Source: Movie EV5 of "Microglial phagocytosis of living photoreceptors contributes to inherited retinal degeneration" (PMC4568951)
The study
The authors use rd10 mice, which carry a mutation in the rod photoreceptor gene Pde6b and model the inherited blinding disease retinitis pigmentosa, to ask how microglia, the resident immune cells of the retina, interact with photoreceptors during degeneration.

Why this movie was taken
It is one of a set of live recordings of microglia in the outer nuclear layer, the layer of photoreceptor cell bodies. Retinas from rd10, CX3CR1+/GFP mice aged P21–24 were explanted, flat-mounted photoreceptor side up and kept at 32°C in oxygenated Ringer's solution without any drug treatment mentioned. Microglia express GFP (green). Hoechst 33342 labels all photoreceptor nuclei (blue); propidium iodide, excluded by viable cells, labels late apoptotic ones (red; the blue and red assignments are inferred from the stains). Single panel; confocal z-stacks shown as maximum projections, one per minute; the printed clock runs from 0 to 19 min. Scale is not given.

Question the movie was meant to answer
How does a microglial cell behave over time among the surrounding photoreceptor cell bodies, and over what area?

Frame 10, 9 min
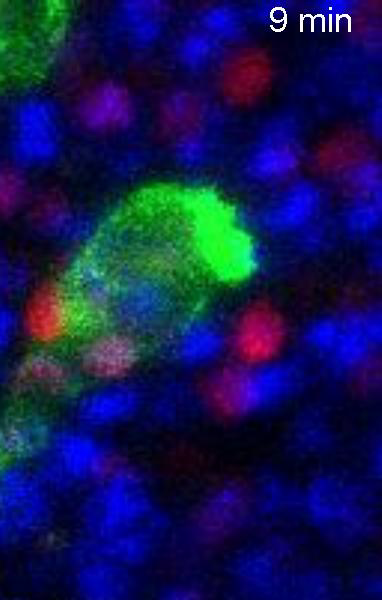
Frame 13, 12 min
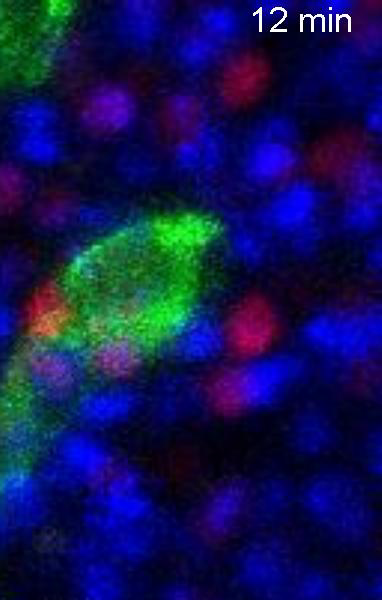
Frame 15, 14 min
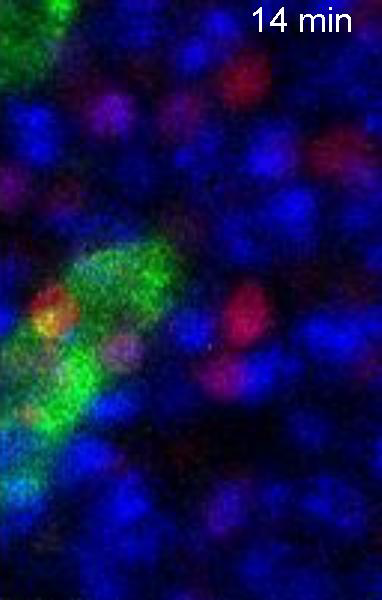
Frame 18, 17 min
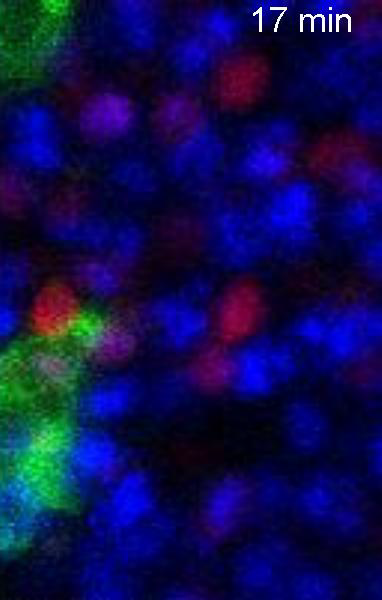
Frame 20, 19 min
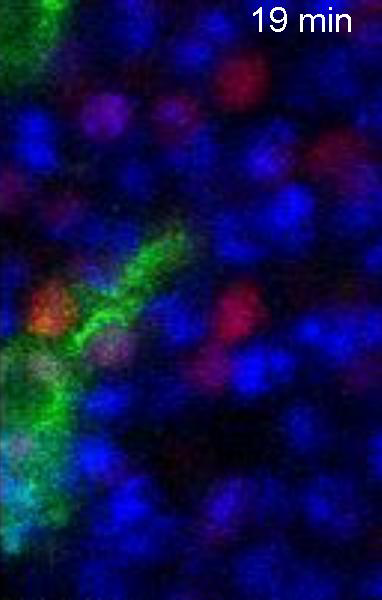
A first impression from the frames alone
The whole microglial body relocates by squeezing through a rod-to-rod gap, and the rear collapses in about a minute. Seen: the body compacts by 9 min. A GFP-rich bulge fills the strand beyond the gap at 13-14 min. Between 14 and 15 min nearly the whole remaining sac disappears from the old site, leaving a stump and no clear retraction fibres or GFP debris. Known: healthy parenchymal microglia mostly survey with fine processes from a nearly fixed soma. Inference: within the photoreceptor layer this cell uses contractile, amoeboid migration, so one microglia could serve many rods in turn. The clean, abrupt release suggests weak adhesion with stored tension rather than gradual detachment. Part of the apparent collapse could be movement in depth.

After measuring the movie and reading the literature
A whole microglial cell crawls through the photoreceptor layer
In one movie an immune cell in a degenerating mouse retina moves its whole body away within about 16 minutes, as the authors' own legend says, and nearby photoreceptor nuclei shift toward the space it leaves.

What cannot be tested comes first. The movie is a flat projection without scale, so it cannot show whether the cell went between two rods or over them, and it has no readout of force, adhesion or contraction.

Microglia in healthy tissue usually keep their bodies in place (established knowledge). In this one recording of degenerating retina, one cell does not. Its area at the starting site falls from about 33,000 pixels to 158 by 16 min. None of the five other movies shows this (0 of 5), though they were chosen to show other behaviour.

The departure is less abrupt than first described. The rear advances from the start, then takes one step of about 73 pixels between 14 and 15 min, about one and a half stained nuclei, flanked by steps of 23 and 39. A minute earlier, signal lost at the old site reappears beyond the exit. At the fast step most does not: the cell is cut by the left edge, and a change of depth may add to it. A new process later reaches back to the old site.

Squeezing through the gap is not established. The two rods are not driven apart and GFP covers both. Weak adhesion and stored tension remain guesses.

One addition is the neighbours. As the cell leaves, 9 of 9 tracked nuclei within 150 pixels move toward the emptied site, by a median of 11 pixels. Windows starting before frame 9 show no convergence, and nuclei around stationary microglia in two other movies show little or none. Against a purely local effect, 15 of 15 more distant nuclei also move inward, by about 4 pixels, and one flanking nucleus had first moved 13 pixels outward. Closure of the rod layer behind the cell is a reasonable reading; pulling, tissue contraction and focus change are not excluded.

The authors posted this movie to show migration and wrote that migration widens the range over which one microglia can eat rods. Figure 5 omits this cell, Figure 1 shows fixed tissue only, and I found no rear or neighbour measurement. The nearest independent result is travelling reactive microglia visiting neurons one after another in prion-infected brain slices; moving microglia that deform surrounding glia are known from wounded zebrafish brain.

Verdict: real migration, already the movie's stated content; the proposed mechanism is unproven. What remains is nuclear convergence in one case. Tracking nuclei in 3D around several migrating and stationary microglia would decide it.

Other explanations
1) Sac leaves the stack in depth as the main cause: ~0.1. For: GFP imbalance at 14-15 min. Against: balanced transfer a minute earlier, visible body at the exit, field edge explains loss. The EV1 legend says its stacks span the cell; not stated for EV5.
2) Strand is another cell: ~0.04. Against: continuous GFP, bright bulge passing the junction at 12-15 min.
3) Drift: ~0.005; tracked nuclei move up to ~20-30 px, the rear ~280 px.
4) Bleaching or cell death: ~0.005; new process at 17-19 min.
5) True squeezing between the named rods, as a component of migration: ~0.3, undecidable in projection; no gap widening counts against it.
6) For the nuclear convergence: passive infilling, pulling by the cell, field-wide explant contraction, focus change or newly exposed nuclei. Far nuclei moving inward 15 of 15 favours some field-wide part; the local excess and timing favour a link with the departing cell. Not separable here.

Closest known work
PMC4568951 (opened): same movie, same headline (migration; one cell can reach more rods). Left over: rear kinetics and nuclear convergence.
PMC12157537 (opened, passages; 2025 preprint): nearest independent case; reactive microglia in prion-infected brain slices have high somatic mobility and move between neuron bodies. Same: travelling cell visiting neurons serially. Differs: brain, prion disease; no tissue closure in passages read.
PMC11487088 (opened, passages): moving microglia deform astrocytic processes in wounded zebrafish brain, with tension shown by laser cutting. Same: microglia deform tissue; differs: traction on astrocytes, not nuclei closing behind a cell.
PMC4958518 (opened, passages): same group, rd10 explants, phagocytosis; no whole-body relocation in passages read.
PMC3398896 (opened, passages): migration into injured hippocampal layer, 20-min sampling.
Not opened: PMC4073275, PMC9869768, PMC4598863 (leads only).

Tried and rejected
Drift, saturation and bleaching as cause of the collapse: rejected. Gap widening: not found. Focus jump: no sign in Hoechst sharpness, a weak test in projections. Front tracking dropped because the mask reaches the field edge. EV4 rates not used: clock in seconds, Figure 5D in minutes. Withdrawn from my first draft: that flanking nuclei were nearly still until 11 min; one moved 13 px outward. Literature searches found no direct match for nuclei closing behind a microglia; ten titles-and-abstracts searches at most, so absence is weak evidence.

